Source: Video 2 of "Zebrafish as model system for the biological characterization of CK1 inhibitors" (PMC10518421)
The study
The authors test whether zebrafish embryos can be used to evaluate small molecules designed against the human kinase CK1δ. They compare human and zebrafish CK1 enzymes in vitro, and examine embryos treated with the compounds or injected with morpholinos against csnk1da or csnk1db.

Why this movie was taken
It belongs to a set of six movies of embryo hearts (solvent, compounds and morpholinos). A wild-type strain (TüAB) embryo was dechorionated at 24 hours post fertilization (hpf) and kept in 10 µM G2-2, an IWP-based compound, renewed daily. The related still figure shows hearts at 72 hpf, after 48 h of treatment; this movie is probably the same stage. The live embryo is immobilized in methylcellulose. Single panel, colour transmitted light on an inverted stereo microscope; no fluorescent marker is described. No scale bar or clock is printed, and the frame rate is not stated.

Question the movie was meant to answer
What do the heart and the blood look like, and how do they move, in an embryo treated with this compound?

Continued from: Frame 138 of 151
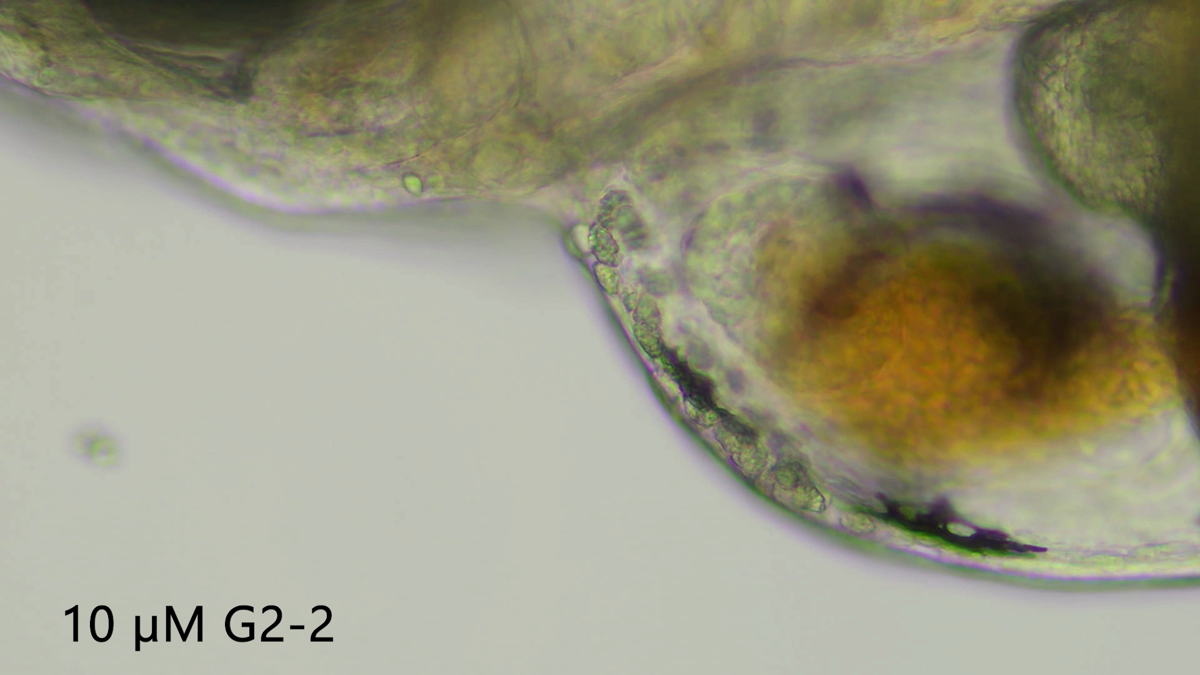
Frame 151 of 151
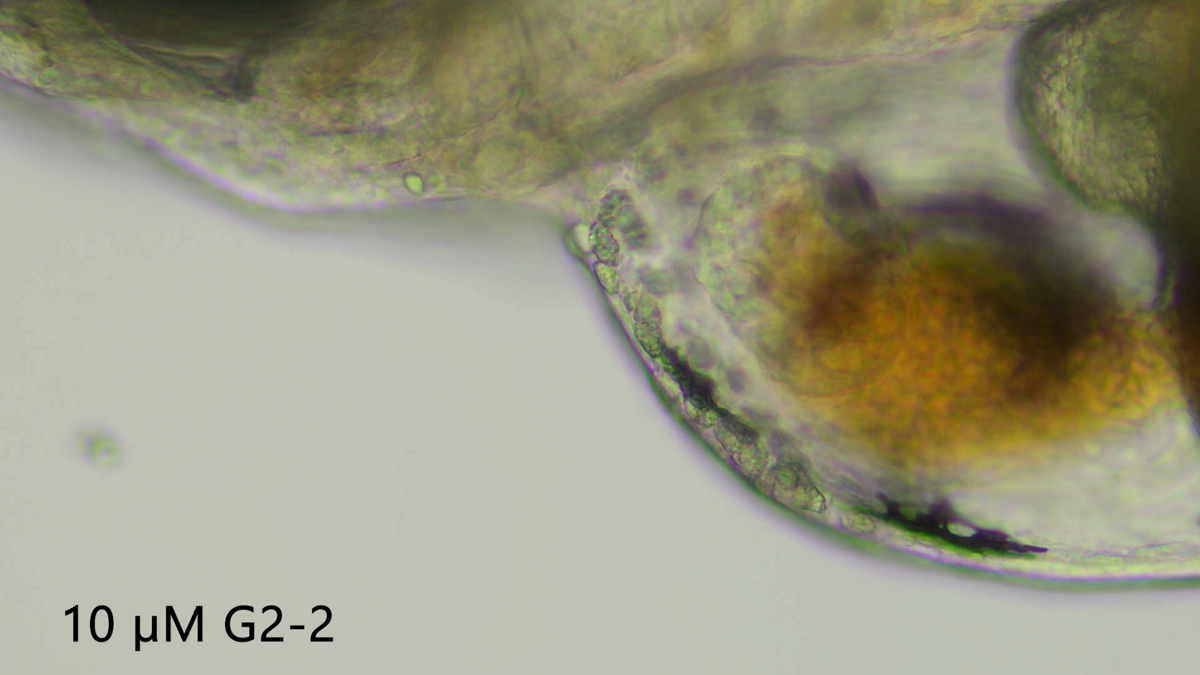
The ventricle carries out most of its slow refill, the third seen in this movie. Its head-side blood pocket deepens and spreads dorsally along the cobblestoned wall over roughly the first half of the interval, then changes little. The dorsal wall rises into a rounder dome, and the rear border returns over the atrium around a second blood-filled part. Relaxed muscle being stretched by incoming blood fits best, with some rotation into focus. The atrium stays broad, without a squeeze or a tug on the yolk, so filling again appears passive. Inflow red cells move from the yolk toward the atrium early on, then stop and creep slightly back as the ventricle fills. A third beat is not reached before the movie ends.

Under G2-2, this heart therefore keeps mobile blood and repeated atrium-to-ventricle contraction, but with long pauses, incomplete emptying, a congested atrium and persistent oedema. Blood moves to and fro at the inflow, and none is visible in the vessels beyond the ventricle, whereas the solvent-treated heart in the companion movie sends visible blood into the gill-arch vessels. Poor forward output is therefore probable, though focus and viewing angle differ. This movie cannot assign these features to CK1δ inhibition rather than Wnt-related or general toxicity.

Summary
The heart is a two-chambered pump: the atrium receives venous blood across the yolk and fills the ventricle, which should eject toward the gill arches. In this embryo the ventricle begins the movie refilling slowly without contraction, then both chambers pause with nearly stalled red cells (frames 1–46). Cells at the inflow shift back toward the yolk (47–49), the atrium starts to contract at frame 50, and it is tightest at about frame 52, tugging on the yolk surface and losing about 30% of its blood outline. The ventricle is fullest at frames 52–55, while the atrium is already refilling. It empties fastest at frames 55–58, and its blood fades to a residue by about frame 69. It then refills without an atrial squeeze (about 70–85) and waits. The second atrial contraction comes at frames 116–118, ventricular emptying starts at about 121, and the residue is reached near frame 134. A third slow refill runs to the end. The two cycles are about 66 frames apart and keep the atrium-to-ventricle order, with a delay of about five frames. The atrium stays congested between beats, and the distended pericardium persists throughout.

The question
The movie answers much of this. Under G2-2 the heart lies in a swollen pericardium, with a blood-packed atrium and a smaller ventricle with a cobblestoned wall (frames 1, 75, 151). It contracts in sequence, atrium first (50–58 and 116–123), with long pauses (20–46, 85–113). The solvent-treated heart in the companion movie beats about every 11 frames and the control-morpholino heart about every 10, so if all were filmed at one frame rate this heart runs at roughly one sixth of the normal rate. Wild-type hearts at 72 hpf beat about 143 times a minute at room temperature (PMC4335124), which would put this one near 24. Blood is haemoglobin-rich and mobile, and at the inflow it moves to and fro: toward the yolk just before the atrial squeeze (47–49, 113–114), toward the atrium during ventricular contraction and early refilling (59–78, 124–143). The ventricle loses most of its concentrated blood but keeps a residue. No blood is visible in vessels beyond it, whereas the solvent control fills its gill-arch vessels, so forward output is probably poor; focus and viewing angle differ, so this is not proof. One embryo per condition cannot show that CK1δ inhibition caused these features.

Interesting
First, a little over half of the growth in the ventricle's head-side blood pocket comes before the atrium squeezes (frames 70–115), and the atrial beat adds the rest. Embryonic zebrafish hearts have both an early filling wave and an atrial one, and slowing the heart with lidocaine lengthens the gap between them (PMC2773122). The slow rhythm may therefore simply give passive filling time to finish, helped by high venous pressure. Venous red cells move toward the atrium while this happens, which favours a venous source over blood falling back from the outflow tract. I am fairly sure of the timing. High-speed tracking of labelled red cells would measure each share.

Second, inflow cells speed up toward the yolk just before they streak with the atrial squeeze, so part of each atrial stroke is probably lost backward. I am fairly sure of the direction before the squeeze, less of the streaks themselves. Whether the atrioventricular junction also leaks is not shown. Particle velocimetry and endocardial-reporter imaging of the valve region could test both.

Third, long pauses with 1:1 conduction across two beats point to slow pacemaking or failed spread into the atrium, rather than dropped ventricular beats. Zebrafish *schneckentempo* mutants show the same pattern, slow firing with normal atrioventricular conduction, because their pacemaker cells generate too few excitations (PMC4335124). The companion movie of another compound, G2-3, is also slow (about 46 frames per beat), but the *csnk1da* and *csnk1db* morphant hearts beat about every 10 frames, like the controls. In these single embryos, then, slowness goes with the compounds and not with the knockdowns, which could mean an off-target effect or stronger or combined inhibition of both paralogues. Double knockdown, washout, and calcium or voltage mapping at a known frame rate would separate these.

